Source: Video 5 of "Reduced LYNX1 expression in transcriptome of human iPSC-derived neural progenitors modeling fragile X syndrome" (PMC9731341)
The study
The authors grow neural progenitors as neurospheres from induced pluripotent stem cells of male donors with fragile X syndrome (lacking the protein FMRP) and control males. They compare gene expression and test whether a neutralizing antibody against tissue plasminogen activator (tPA) affects early differentiation.

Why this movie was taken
It is one of a set showing untreated and antibody-treated (200 ng/ml, added after plating) neurospheres from control line HEL11.4 and fragile X lines HEL70.3 and HEL100.1. The file has no descriptive caption or label, so which line and treatment it shows is unknown. Single-panel, label-free phase contrast, grey scale, no fluorescent marker. Neurospheres were plated in medium without mitogens, allowing attachment and differentiation. In this set, imaging began 2.5 h after plating and lasted up to about 24 h; 56 frames here, with the frame interval and scale not given and no printed clock.

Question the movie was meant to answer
How do a plated neurosphere and the cells at its edge behave over the first day, for comparison between lines and with or without tPA antibody?

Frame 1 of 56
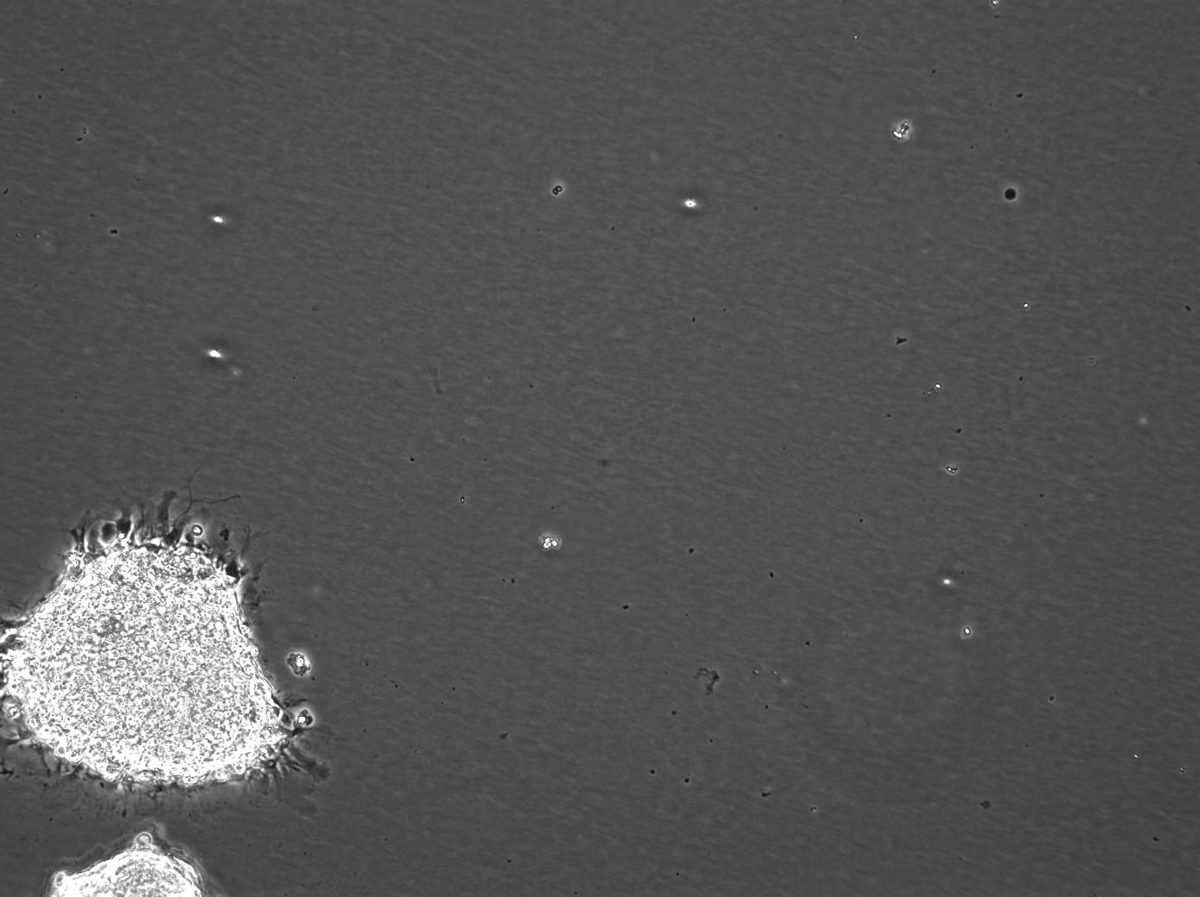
The system is a ball of human neural progenitors, a neurosphere, plated onto an adhesive surface without the mitogens that kept its cells dividing. In neurospheres generally, rim cells grip the substrate through integrins, push out actin-driven protrusions and then move outward, radial glia-like cells first and young neurons often along their processes, while cadherin contacts hold the core together. tPA is a secreted protease that activates plasminogen and can also signal through cell-surface receptors, so blocking it might alter how rim cells extend and leave. Because this file's line and treatment are unknown, its behaviour cannot be credited to FMRP loss or to the antibody.

The main sphere has already attached and begun to spread: its rim cells send short processes and flat, phase-dark lamellae onto the substrate, mostly at the top and lower right margins, and one has grown a thin, branched process. The straighter flank between these regions bears few protrusions, so adhesion is uneven, and pull from the anchored regions probably gives the sphere its angular outline. The core is still a thick, strongly scattering mass in which single cells cannot be resolved. Two rounded cells or small clumps lie just outside, perhaps shed or dying, and no migrating cells occupy the open substrate yet. A second sphere, only partly in view, lies close below.

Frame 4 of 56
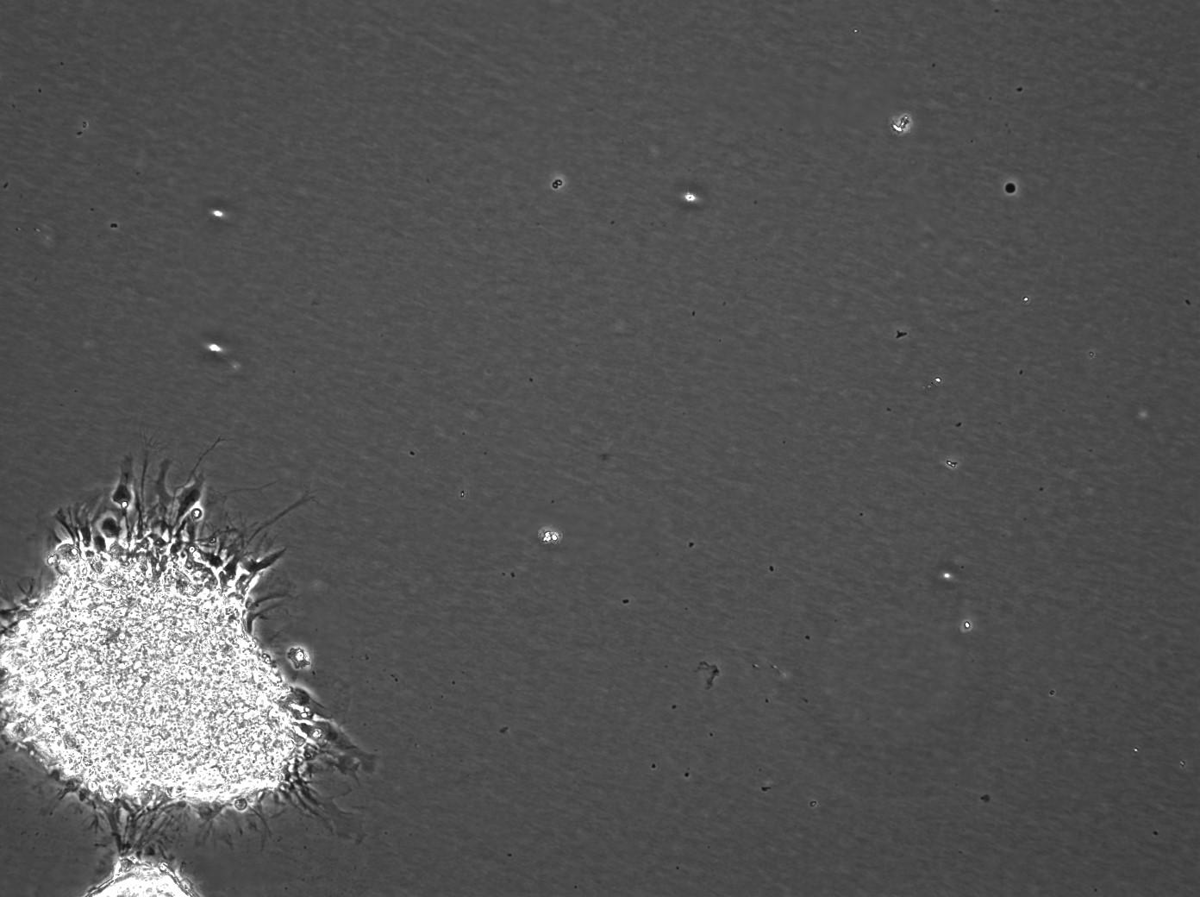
The neurosphere is moving from anchoring to outgrowth: its rim cells lengthen their processes and begin to pull their bodies out of the mass. At the top, short projections have become a radial fringe of thin processes, some branched at the tip, and individual phase-dark cell bodies can now be made out among them. One body has advanced outward behind a broad leading process while its neighbour has hardly moved, so cells are leaving individually, though all remain close to the rim. Actin-driven extension, then myosin-based pulling against new adhesions, is the probable mechanism. Cell identity cannot be read from shape alone.

At the lower right, the margin has spread over one of the two rounded bodies; the other has stayed put. The upper part of the bare flank now bears processes too.

Below, the second sphere drew its visible edge back mostly before the processes of the first had visibly spanned the gap, so that retreat is better explained by settling, compaction or a shift than by pull. Processes then crossed and gathered on its edge, which has narrowed to a point at the contact. The pointing suggests tension along the bridge.

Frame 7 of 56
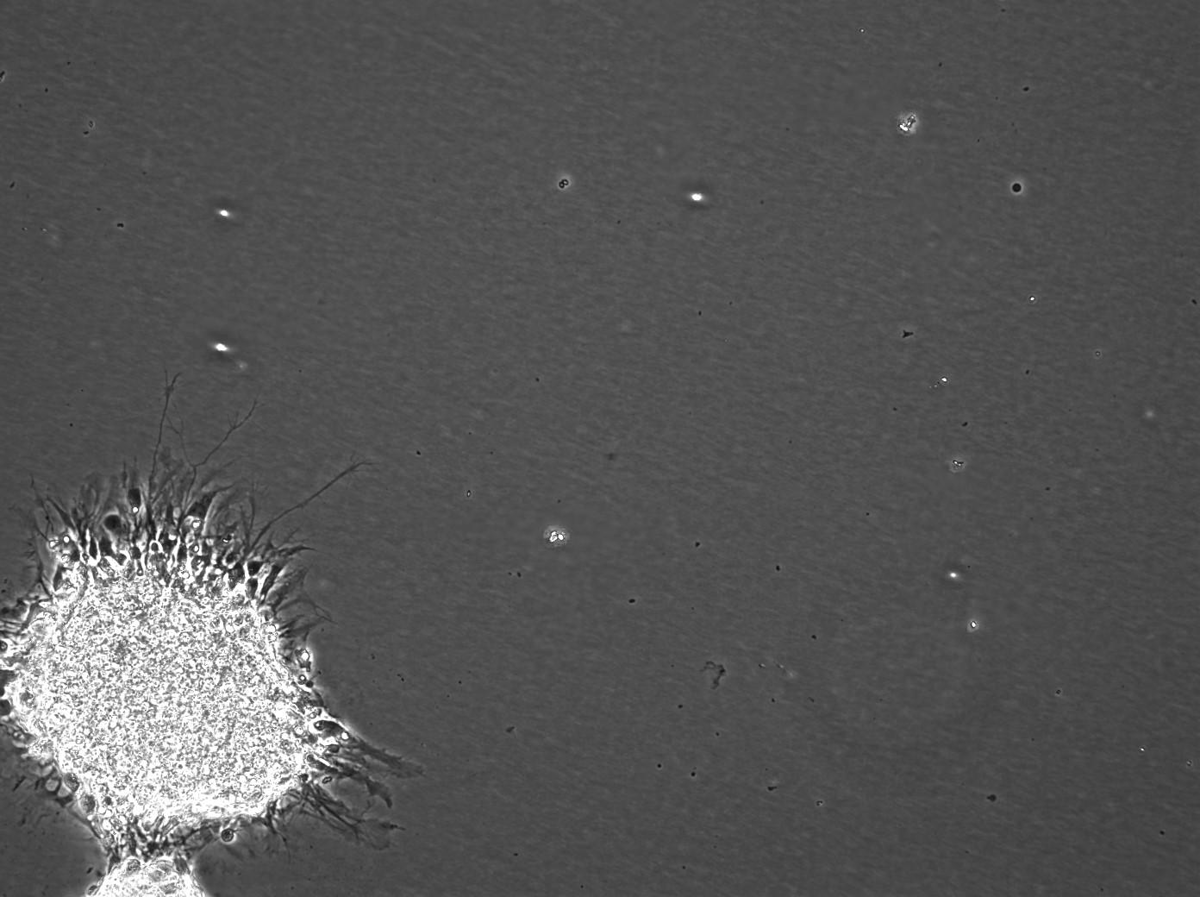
The rim cells now put most of their effort into lengthening processes rather than moving their bodies. At the top, three thin processes have grown steadily well past the fringe and end in small branched tips, consistent with growth cone-like exploration driven by actin at the tip and microtubules behind it. They could be early neurites or thin radial glia-like processes. The leading cell bodies beneath them have barely advanced since their first step outward, so somal departure has paused while the processes run ahead. At the lower right, cells extend broader, flatter lamellae instead.

The sphere itself is spreading: its formerly bare flank has bowed outward and met the remaining rounded body, which stayed put while the margin came to it. More elongated cells can be made out around the rim, probably as the edge thins and cells crawl from under the mass.

The gap to the second sphere has narrowed and its pointed contact is now broad, so continued spreading, perhaps with pull along the bridge, is bringing the two together.

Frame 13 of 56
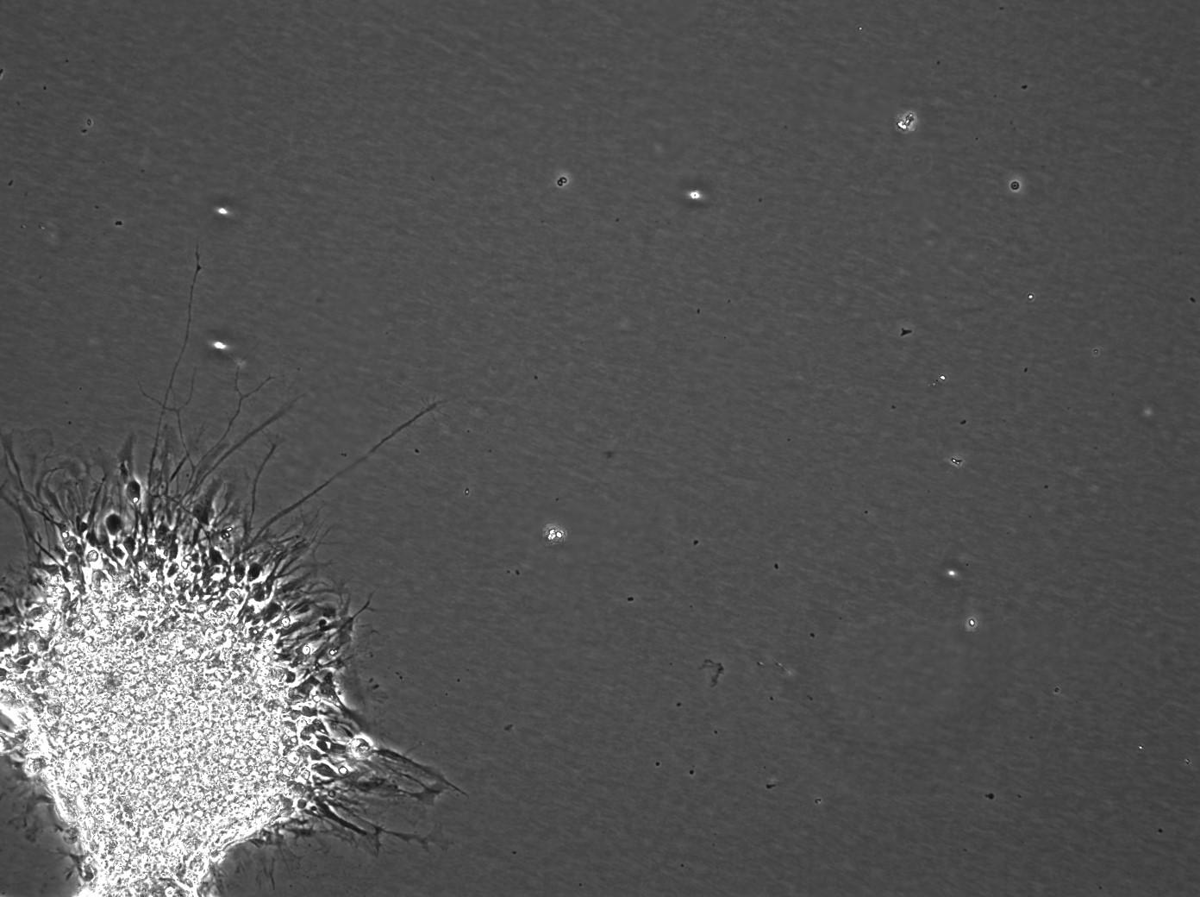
The neurosphere is now doing two things at once: its rim is loosening into a radial outgrowth zone while its core fuses with the sphere below. Two long processes at the top keep extending steadily and nearly straight. Another long process between them gains little length and carries several side branches, consistent with tips that either persist or stall and fork. The two conspicuous cell bodies beneath have hardly moved, so process growth still outpaces soma translocation.

Along the formerly bare flank, elongated cells have emerged in a deepening band, making outgrowth nearly continuous from the top to the lower right. There, lamellae have drawn out into longer, pointed processes. A bright, rounded cell has just appeared at their base; it could be dividing, detaching or dying.

The gap below has closed into a neck roughly half as wide as the sphere, and the adjoining left margin has straightened and lost much of its fringe. Cadherin adhesion and actomyosin tension probably drive this coalescence. The thick mass as a whole has not shrunk: its upper edge gives way as cell bodies resolve there, while its lower part broadens into the neck, so outward traction and fusion reshape the core together.

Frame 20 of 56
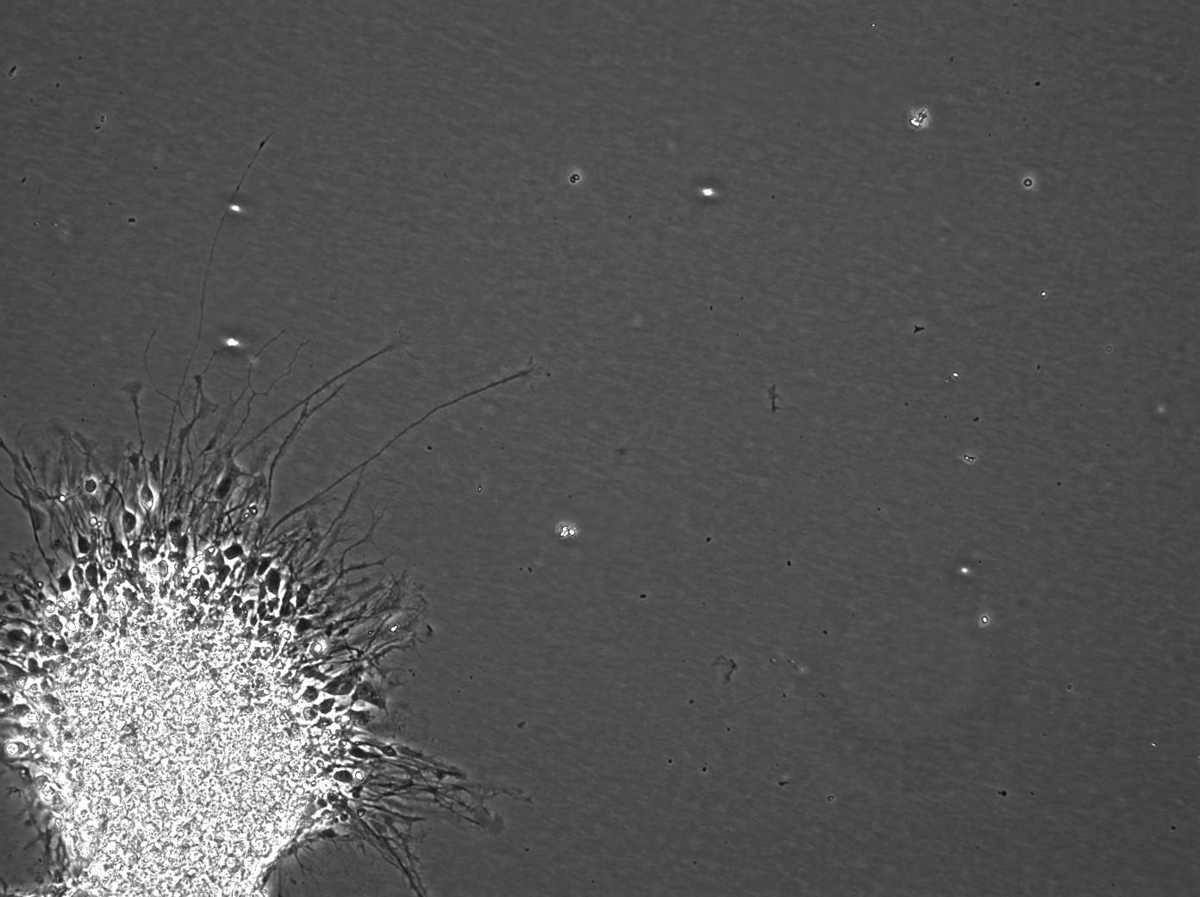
Rim cells are now turning the loosened edge into a migratory zone, though long processes still lead. The longest process keeps lengthening behind a small dark tip, and the process to its right continues to grow too. Another between them has caught up, and shorter neighbours end in broad fans, consistent with lamellar growth cones gripping the substrate.

Cell bodies behave individually. The two conspicuous somata at the top remain almost stationary, one now haloed and so probably thicker, while two others have moved outward through the fringe, one of them fairly quickly near the end. The slower of these keeps an attached, elongated shape, as expected if it builds enough traction to pull its nucleus forward; the quicker one has rounded up, so it may be detaching or carried by its neighbours. More bodies are resolved as the core edge loosens behind them, and the flank and lower-right cells have extended a dense mesh of processes.

The bright cell at the lower-right base lost its rounding almost at once; division followed by respreading fits, but I see no clear daughters. The neck below has widened to about three quarters of the sphere's width, so fusion continues.

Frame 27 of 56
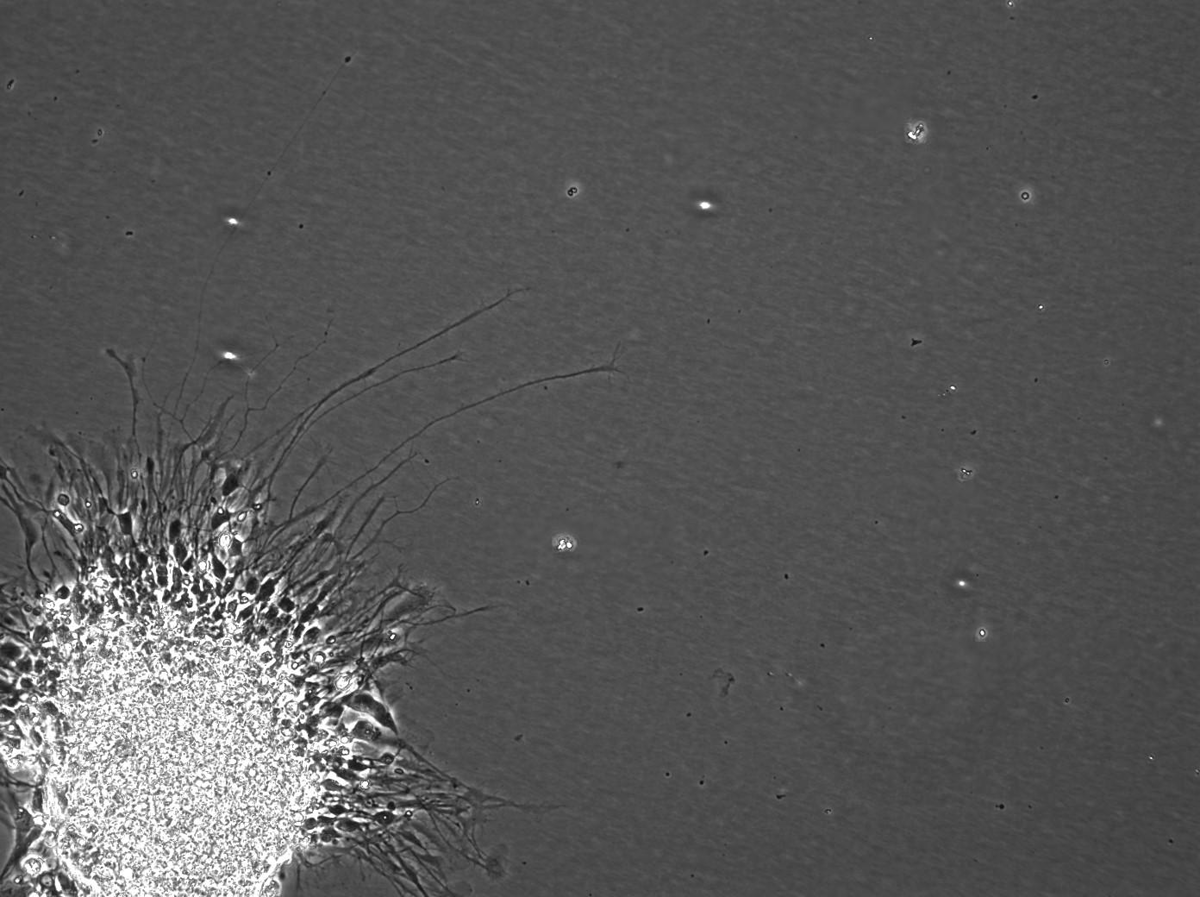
The outgrowth zone is now expanding on two levels: a few leading processes invade open substrate, while the cells behind them thin out the core edge. The longest process has kept advancing behind its compact dark tip, leaving a very fine shaft. Three others keep growing steadily, two side by side and the third ending in a small fork. Sustained, directed extension looks like early neurites, with actin-based tips and microtubule-filled shafts, though radial glia-like processes cannot be excluded.

Cell bodies still lag far behind. The dark soma at the top has barely moved, and its haloed neighbour has lost its halo, probably by flattening or elongating. Below them the band of resolved bodies has deepened into the former core, so the mass is loosening from its rim.

Between the flank and lower-right fringes, broad flat cells have progressively spread, one becoming large and wedge-shaped. These probably favour lamellar adhesion, suggesting mixed behaviours or cell types. Other cells are now entering the bare bay at the lower left, so outward spreading continues around the fused neck.

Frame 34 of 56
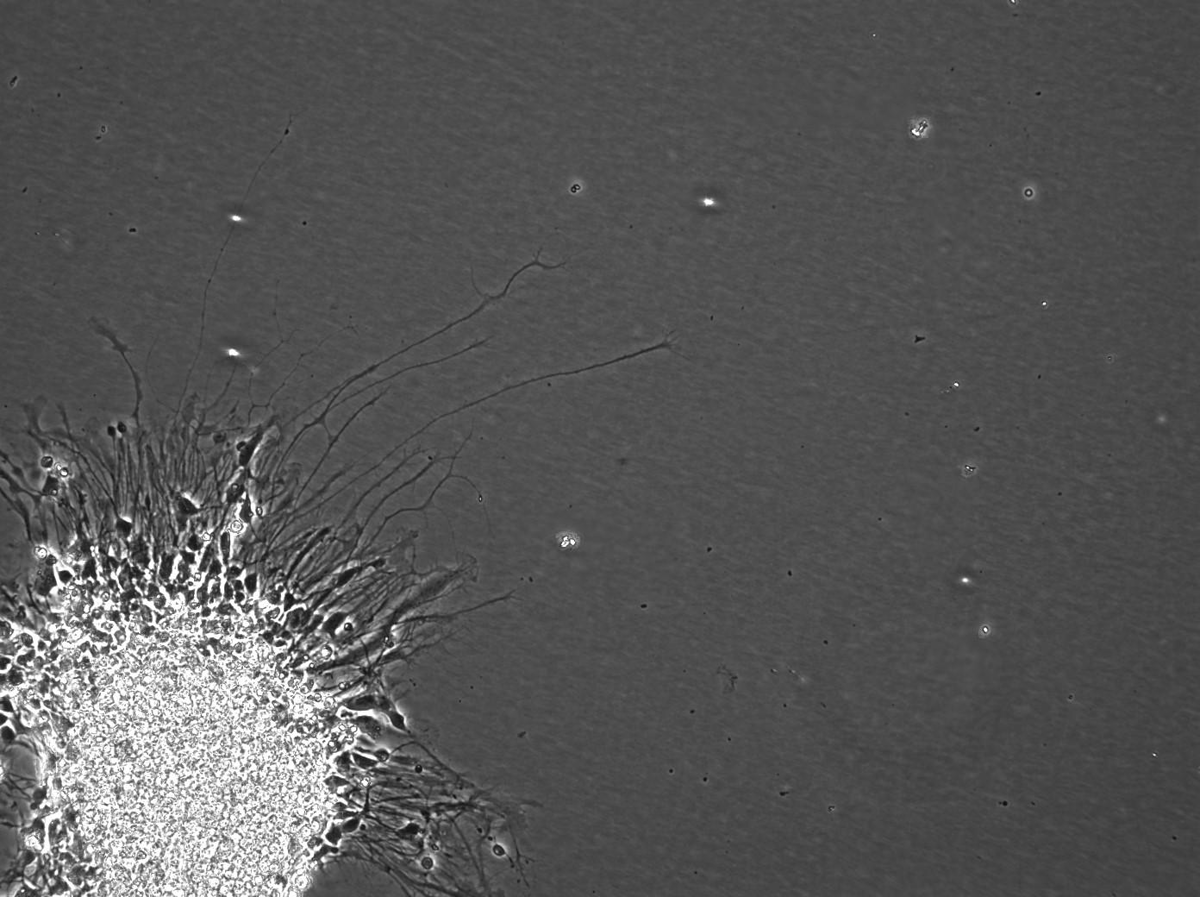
Outgrowth is now changing character: the leading processes no longer advance together, and the longest one has pulled back and started again. Soon after its last advance its dark tip withdrew along the shaft, losing over a third of the visible length as the remaining shaft became thicker and beaded. It then turned and by now has regained about half the loss. Lost tip adhesion with actomyosin pulling back would explain the retraction, and a new growth cone forming on a surviving shaft the quick recovery. Of the side-by-side pair, the longer has grown a little, then bent and forked, and the shorter has barely gained. The third keeps advancing nearly straight, so growth now differs from tip to tip.

One dark soma that had already crept through the fringe at the top continues its slow outward advance, with other cells strung behind it, perhaps because anchored processes carry enough traction to pull the nucleus. The dark soma that stayed still before remains near the core. Along the flank, elongated bodies and processes have aligned into a deeper radial array, while the wedge-shaped cell has narrowed, so its broad spreading was transient. At the lower right, two rounded cells now sit among the processes, one just rounded from a spindle-shaped body, with no clear division or death.

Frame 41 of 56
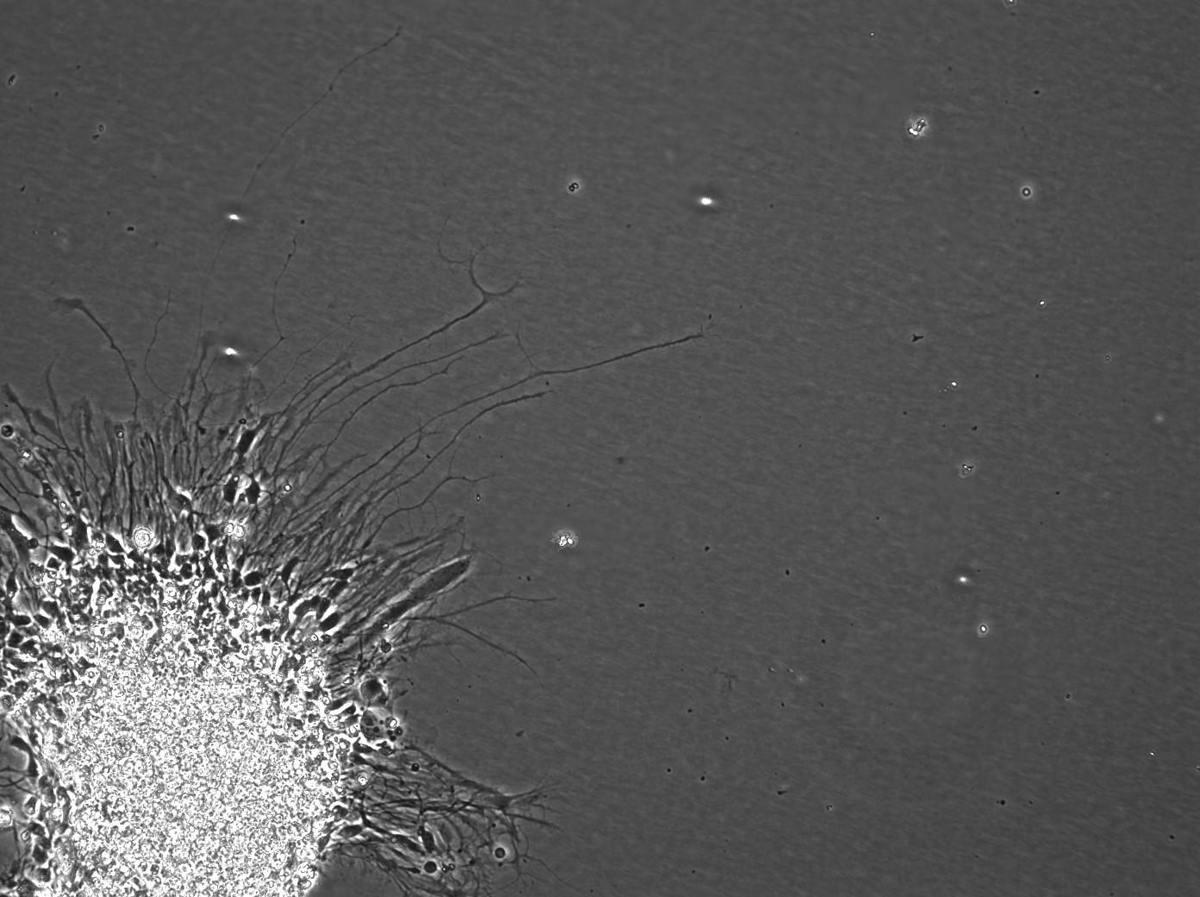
The outgrowth zone is now remodelling as much as it advances. The longest process has completed its recovery: its tip grew out step by step, first near its old path and then along a bent course, and has passed the farthest point it had reached before retracting. Its fine shaft therefore survived the setback and could support a new advancing tip.

The forked process has pulled its end back and now splays into curved branches, consistent with lost tip adhesion and re-exploration. The third long process gains only a little but sprouts a side branch, while a shorter neighbour grows quickly alongside it, perhaps guided by contact.

Somata remain slower: the leading dark one at the top slipped back slightly before a small net advance, and the boundary between resolved bodies and the thick core has stopped receding inward. On the flank, a broad, blunt spindle has become prominent, a large cell or bundled processes.

Below it, angular cells became rounded and granular late in the interval, suggesting stress or death, though division is possible. At the upper core edge a large bright cell rounded up abruptly early in the interval and has stayed round without visible daughters, so arrest, loose attachment or damage fits at least as well as division.

